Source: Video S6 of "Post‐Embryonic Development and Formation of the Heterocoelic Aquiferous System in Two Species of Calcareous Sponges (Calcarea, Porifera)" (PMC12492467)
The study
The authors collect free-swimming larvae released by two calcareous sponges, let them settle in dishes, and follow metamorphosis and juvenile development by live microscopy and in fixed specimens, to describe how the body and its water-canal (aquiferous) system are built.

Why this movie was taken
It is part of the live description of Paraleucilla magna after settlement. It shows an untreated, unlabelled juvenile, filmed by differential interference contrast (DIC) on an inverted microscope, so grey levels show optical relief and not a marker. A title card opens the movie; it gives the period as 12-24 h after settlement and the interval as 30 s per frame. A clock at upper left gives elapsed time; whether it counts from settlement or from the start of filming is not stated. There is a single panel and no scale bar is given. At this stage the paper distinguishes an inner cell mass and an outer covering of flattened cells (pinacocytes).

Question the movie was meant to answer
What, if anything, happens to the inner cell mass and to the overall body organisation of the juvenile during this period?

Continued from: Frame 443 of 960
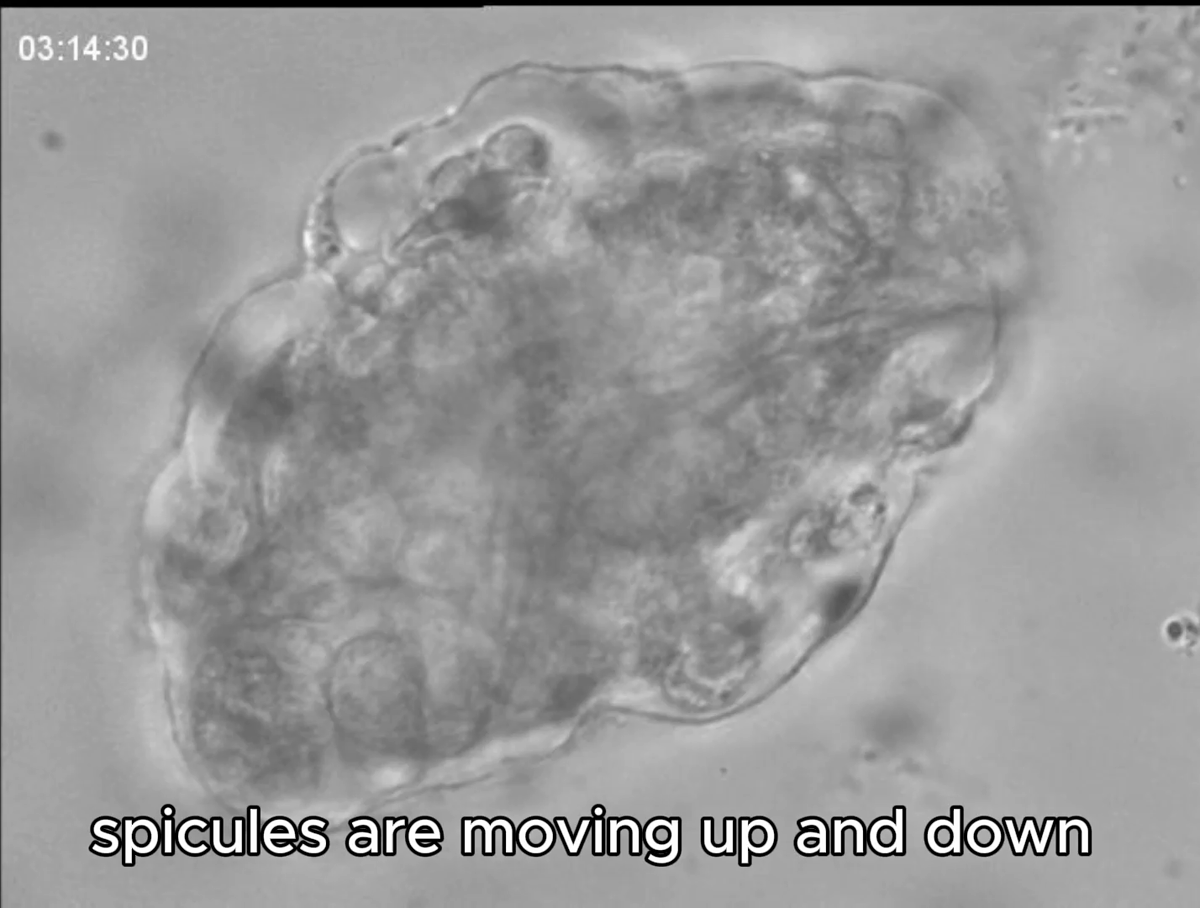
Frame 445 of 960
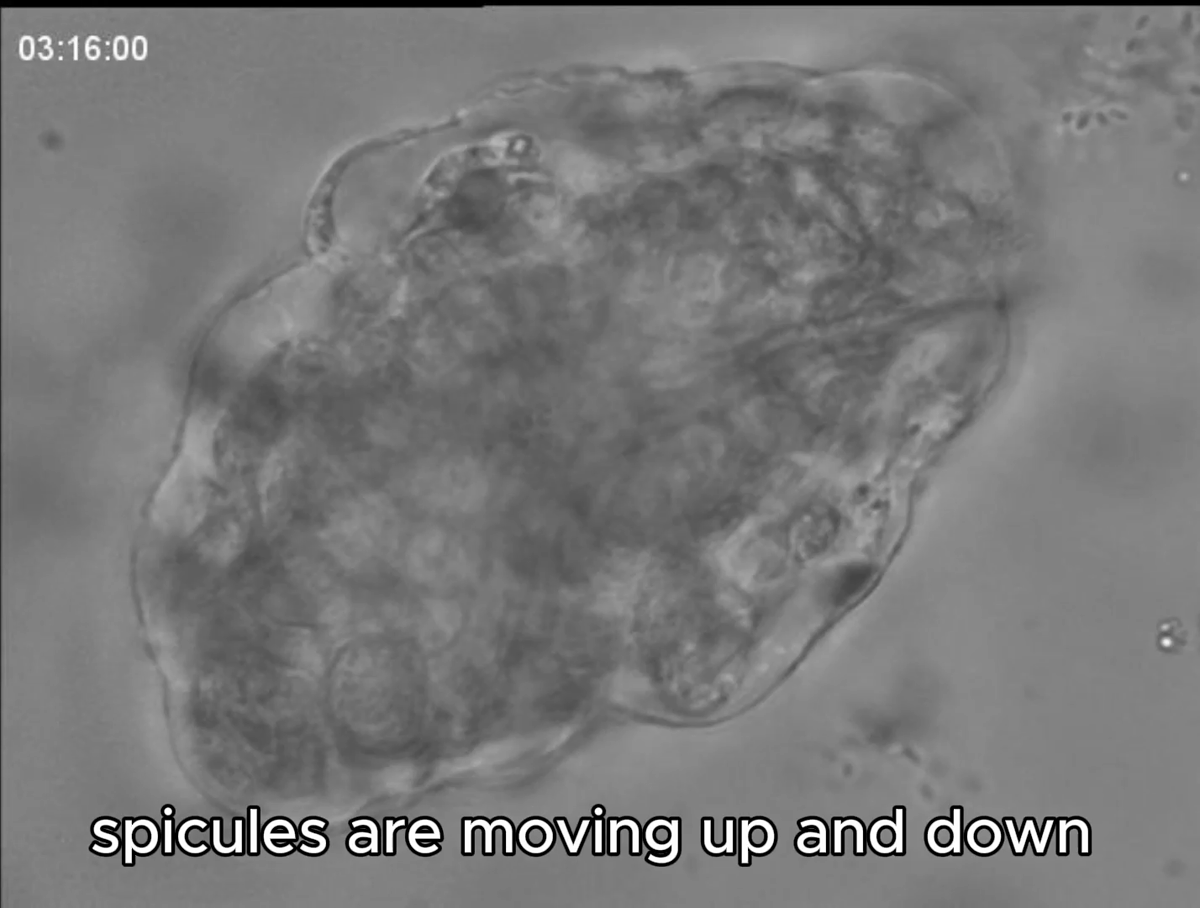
The pinacocyte covering reverses its last local change while the inner cell mass stays solid. The crumpled stretch between the needle-side blister and the pocket smooths out, and the blister flattens into a narrow strip along the mass. A fold that forms and relaxes within about three minutes fits brief contraction followed by spreading, with fluid probably squeezed along or out of this plane, rather than growth.

The dark body keeps its place in the pocket wall but looks more wedge-shaped and drawn out along the sheet, again favouring a pinacocyte cell body. Behind it, a compact, rounded granular cell now stands apart from a paler neighbour and scattered granules, so the pocket probably holds several loosely attached cells. On the opposite flank, the smooth knob gives way to a small granular tip. Debris outside also changes focus, so these may be different levels of the same cells.

The end needle shows over a greater length, with its tip still at the covering; that is not evidence of growth. No chamber or osculum is evident.

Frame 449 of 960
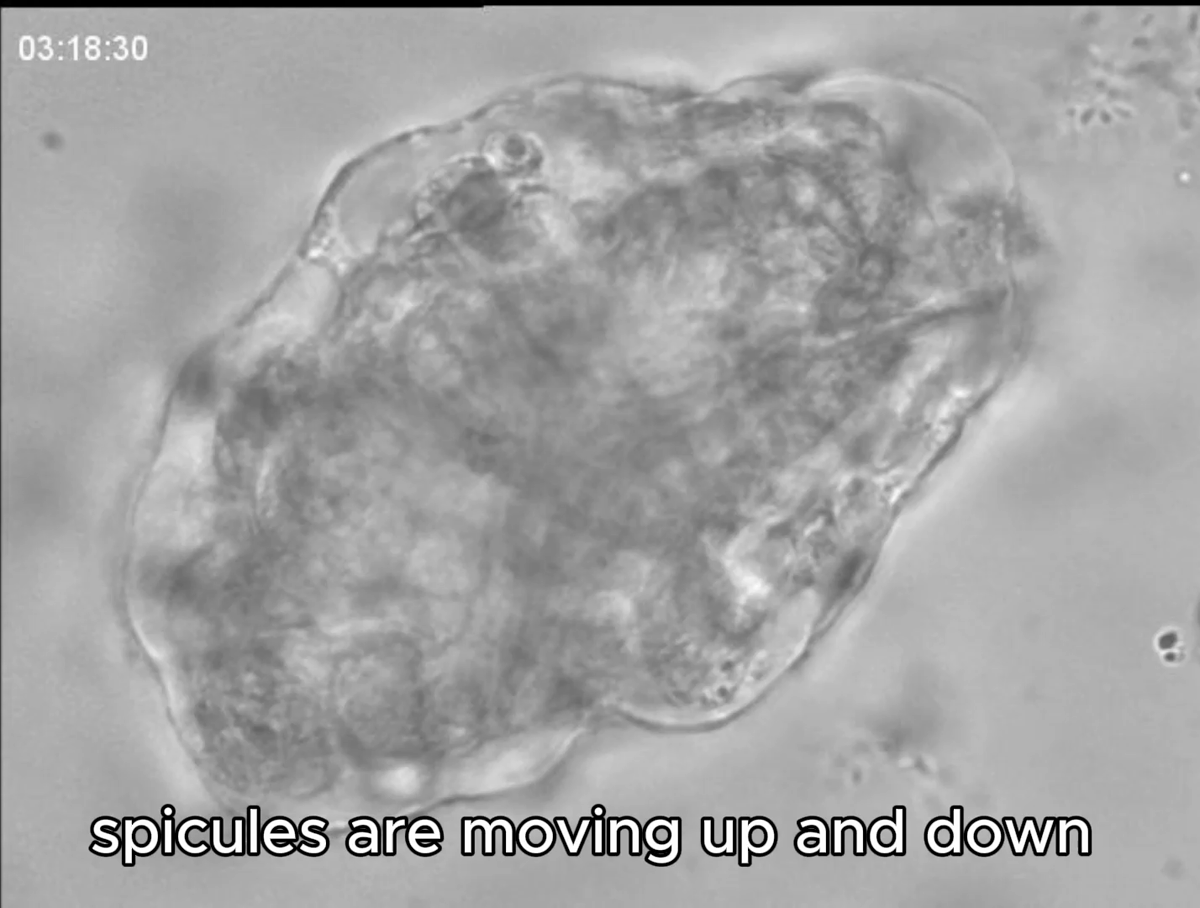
The pinacocyte covering appears to flatten over one flank, while the inner cell mass remains solid. For the first minute its deep notch between bulges barely changes. By 3 h 18 min the neighbouring bulge is lower and the notch nearly smooth, as if the sheet had spread and fluid had moved elsewhere. At the needle end, a clear space with a sharper inner edge now separates the covering from the mass. However, both changes coincide with a jump in focus and brightness, so some of this may be a different level through the same bulges.

The projecting knob again shows as a rounded cell with a distinct centre, making its earlier change to a granular tip more likely a focus effect than rounding up. In the opposite pocket, the compact granular cell loses its outline and the dark body thins against the sheet, which cannot be read as migration or spreading. The end needle still reaches the covering at much the same angle, and no chamber or osculum is evident.

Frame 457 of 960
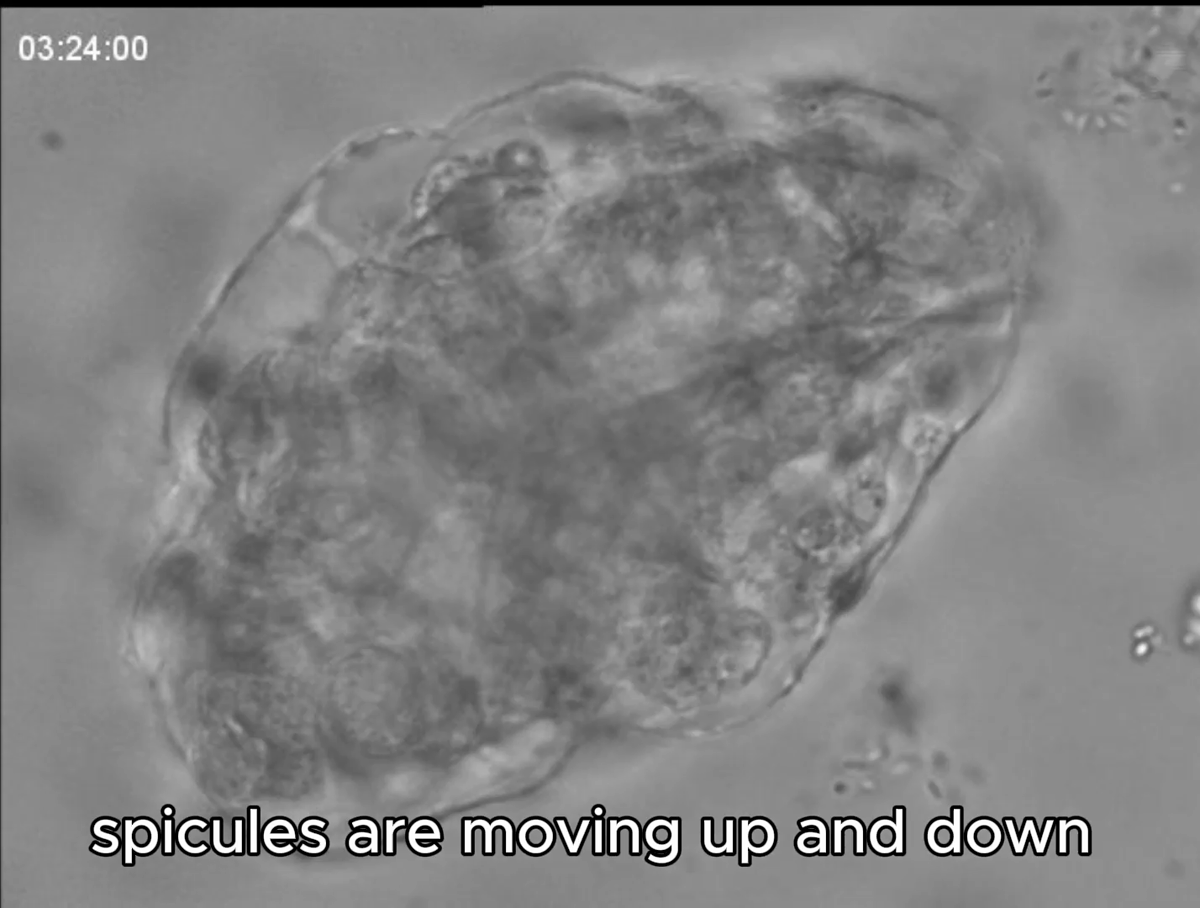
The pinacocyte covering is shifting its subsuperficial spaces around again, and one of its attachments to the inner cell mass now shows clearly. On the notched flank, the sheet lifts outward over about five minutes. The notch becomes a smooth contour, but a forked strand still spans from the covering to the mass, separating two clear spaces. This supports attachment points behind the earlier notches: the strand is probably a stretched cell or cell extension, though a fold seen edge-on could look similar.

Meanwhile the clear blister at the needle end is largely gone by 3 h 21 min, and by 3 h 24 min the space at the opposite end narrows with a new indentation, so fluid is probably being exchanged between regions. The end needle has come back to about the angle it held near 3 h 06 min, so its shallow swing was a reversible rocking of some 10 to 15 degrees, not a lasting displacement. Near it, a small persistent hub now has straight lines radiating from it, possibly meeting spicules or a branched cell. The inner mass remains solid, with no chamber or osculum evident.

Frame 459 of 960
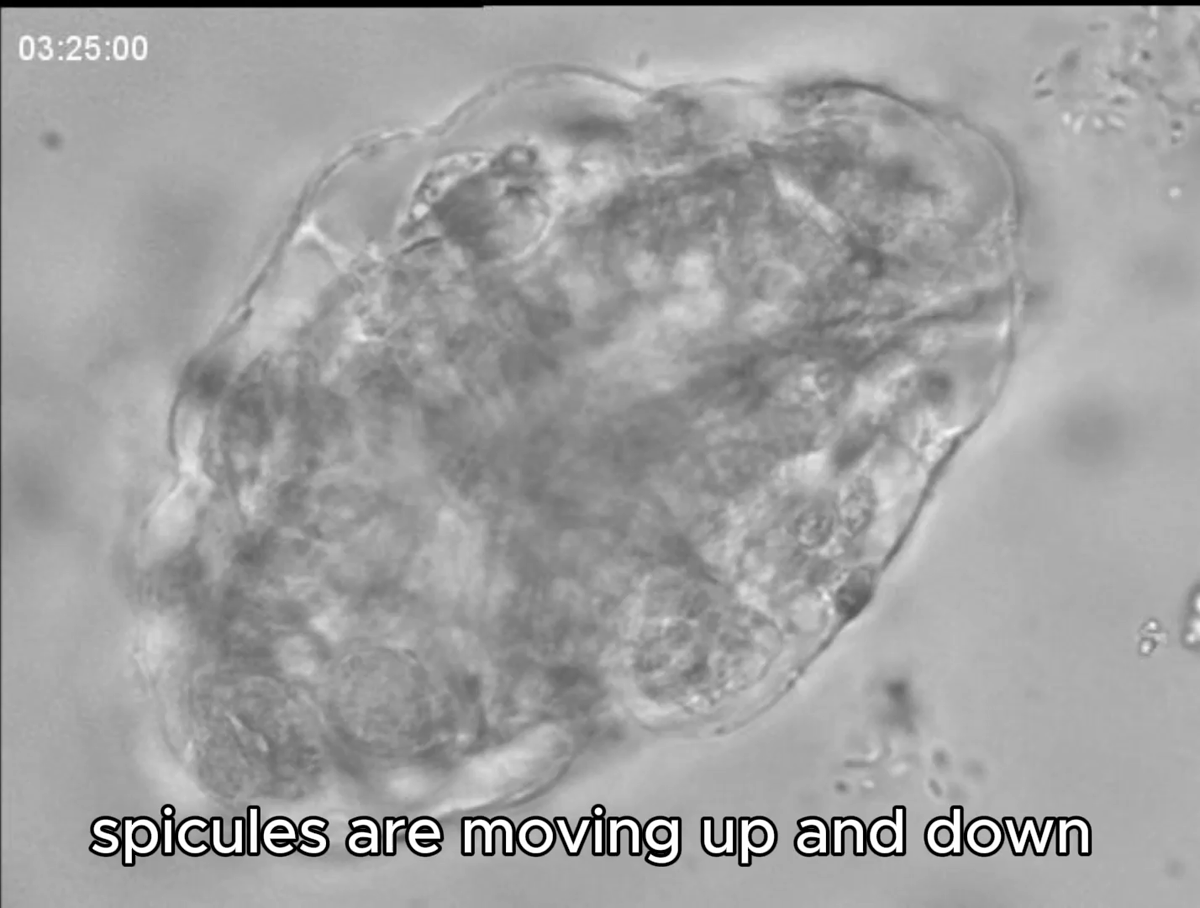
The pinacocyte covering makes another local adjustment over this minute, while the inner cell mass stays solid. On the flank with the forked strand, the strand still ties the sheet to the mass, but the covering beyond it has drawn inward, narrowing the clear space on that side. Persistence of the strand as the sheet moves supports an attachment better than a chance fold, with fluid probably displaced locally.

On the opposite flank, the dark body shows as a compact, teardrop-shaped cell body bulging inward, with the thin sheet continuing from both ends. This is the best support yet for a pinacocyte, although its rounder shape may partly reflect focus, which sharpens granular contents across the body. Two granular cells beside it keep their positions, so no migration is evident.

The hub near the end needle loses most of its radiating lines, weakening the branched-cell reading; one straight rod remains, probably a spicule. No chamber or osculum is evident.

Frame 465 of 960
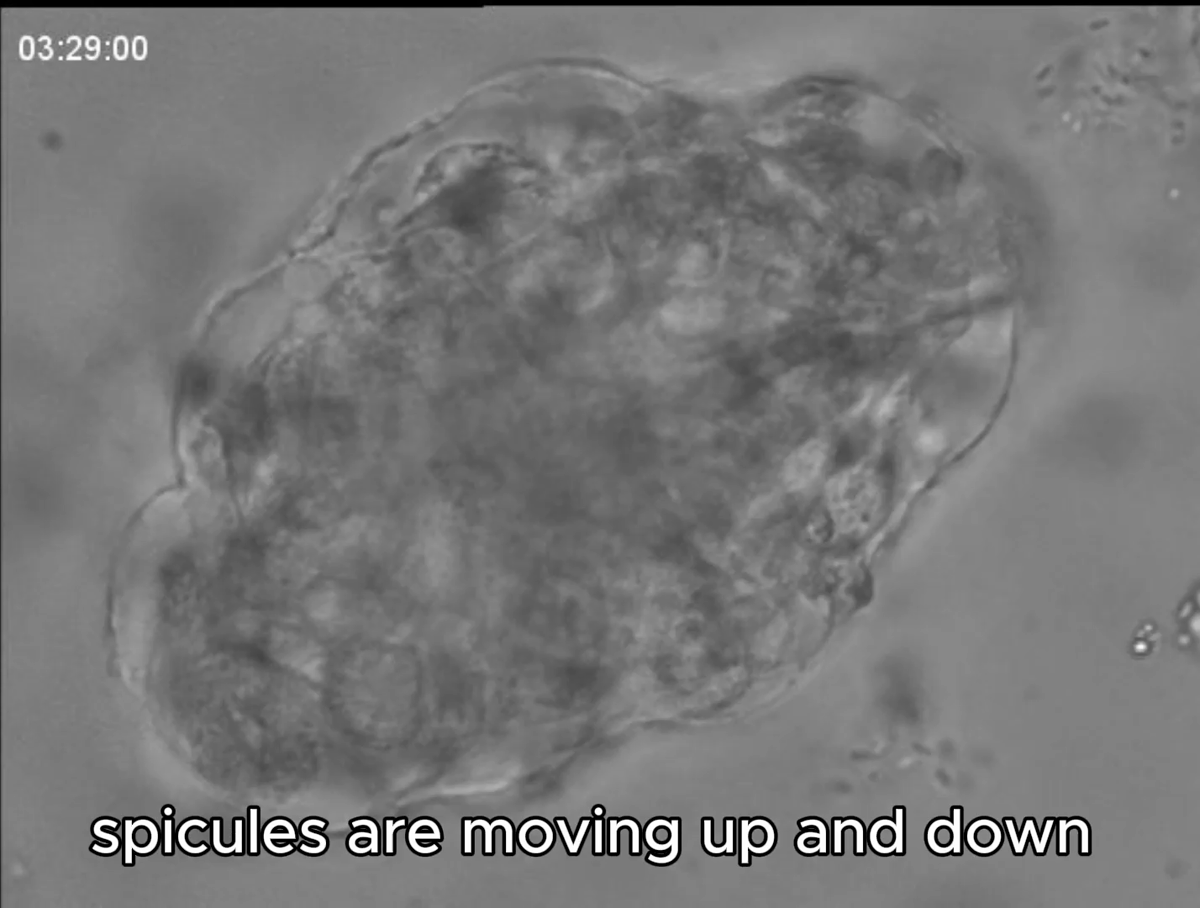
The pinacocyte covering again redistributes its subsuperficial space while the inner cell mass stays solid. On the strand-bearing flank, the forked strand shortens and is lost by 3:28, leaving the sheet drawn against the mass where it stood. The strand was therefore probably a contractile cell or process, although tilting out of the plane could also remove it. Toward the opposite end, a new rounded blister swells beyond a deep notch between 3:26:30 and 3:28, so fluid has probably been pushed along the flank.

On the other flank, the sheet settles inward around the rounded cluster and beside the dark cell body, which now protrudes outward. Its inward bulge is thus not a fixed feature, but it still moves with the sheet, as a pinacocyte should. The granular cells behind it change outline, and a pale one now lies close to the sheet, which fits motility, though focus also shifts. The end needle still reaches the covering at a similar angle. No chamber or osculum is evident.

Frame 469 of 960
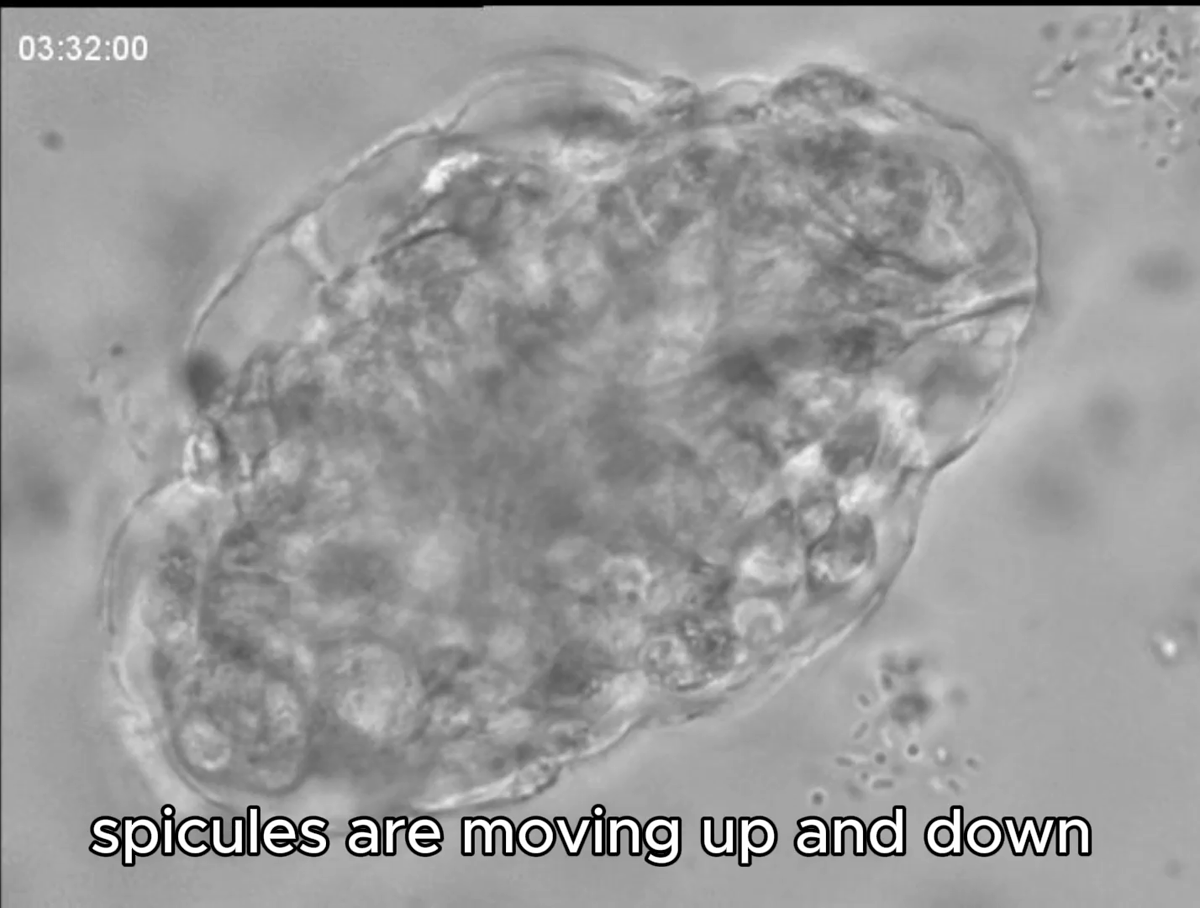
The pinacocyte covering lifts away from the mass again on the strand-bearing flank, stretching an attachment as it goes while the inner cell mass stays solid. At 3:29 the sheet lies close to the mass there. By 3:30:30 a small notch holds a strand, and by 3:32 the contour is smooth, with a Y-shaped strand spanning two enlarged clear spaces. I took this strand as lost; its return at about the same place shows it had probably only shortened or left focus. That suggests a lasting, extensible tether, probably a cell process, that partitions the fluid-filled space.

On the opposite flank, the sheet bulges outward over a row of rounded, vesicle-filled cells, and the dark cell body no longer stands out in it. Focus has shifted across the whole body, so neither departure nor flattening can be claimed.

The same shift gives one far-end cluster a smooth common outline around rounded contents, but shows no choanocyte chamber. At the needle end, at least two straight lines converge on the covering, probably separate spicules. No osculum is evident.

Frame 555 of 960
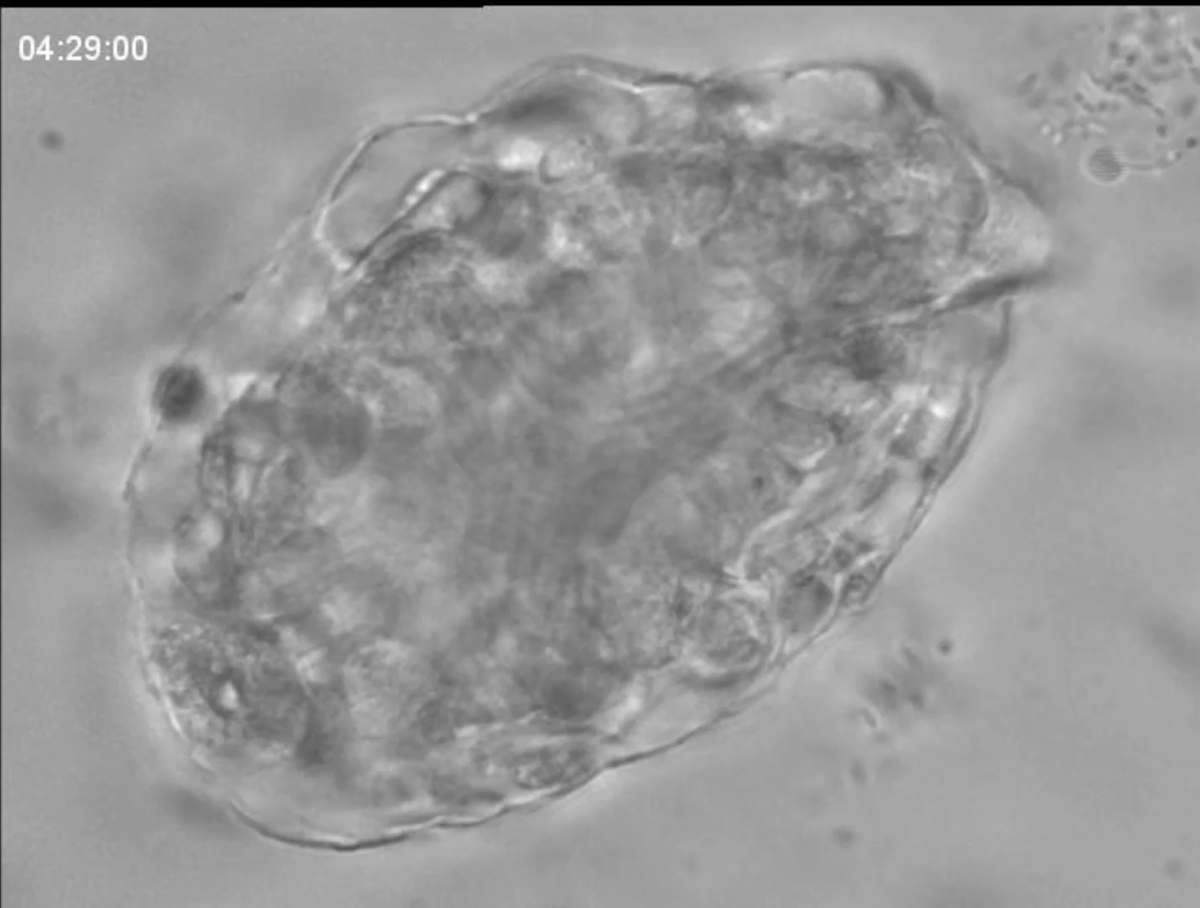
The spicule at the needle end now appears to press on the pinacocyte covering while the inner cell mass stays solid. From about 3:53 a small dark body shows just outside the sheet at the rod's tip, sharpest near 4:20 and slightly apart from the tip by 4:24. It could be an emerging point, but an adhering particle or cell fits its later separation better. By 4:29 the sheet is drawn into a pointed tent around a thicker-looking rod. In other calcareous sponges, spicules can project from the body surface. Here, active pushing or contraction of the body around a fixed rod could produce the tent; piercing and lengthening cannot be confirmed, since focus also changes.

On the strand-bearing flank, the sheet lies close to the mass at 3:41, lifts into a large strand-crossed space by 4:20, then partly settles, leaving a smaller, sharply bounded blister. Fluid is therefore still being redistributed around attachments. The dark, rounded body on this margin is sharp again by 4:01. A similar body has sat at this place, in or out of focus, since about 1 h, so it is not a new arrival; it may be a protruding pinacocyte body, an extruded cell or an adhering particle.

Fine streaks running inward from the needle end lack a cell-lined boundary, so they do not establish a choanocyte chamber; no osculum is evident.

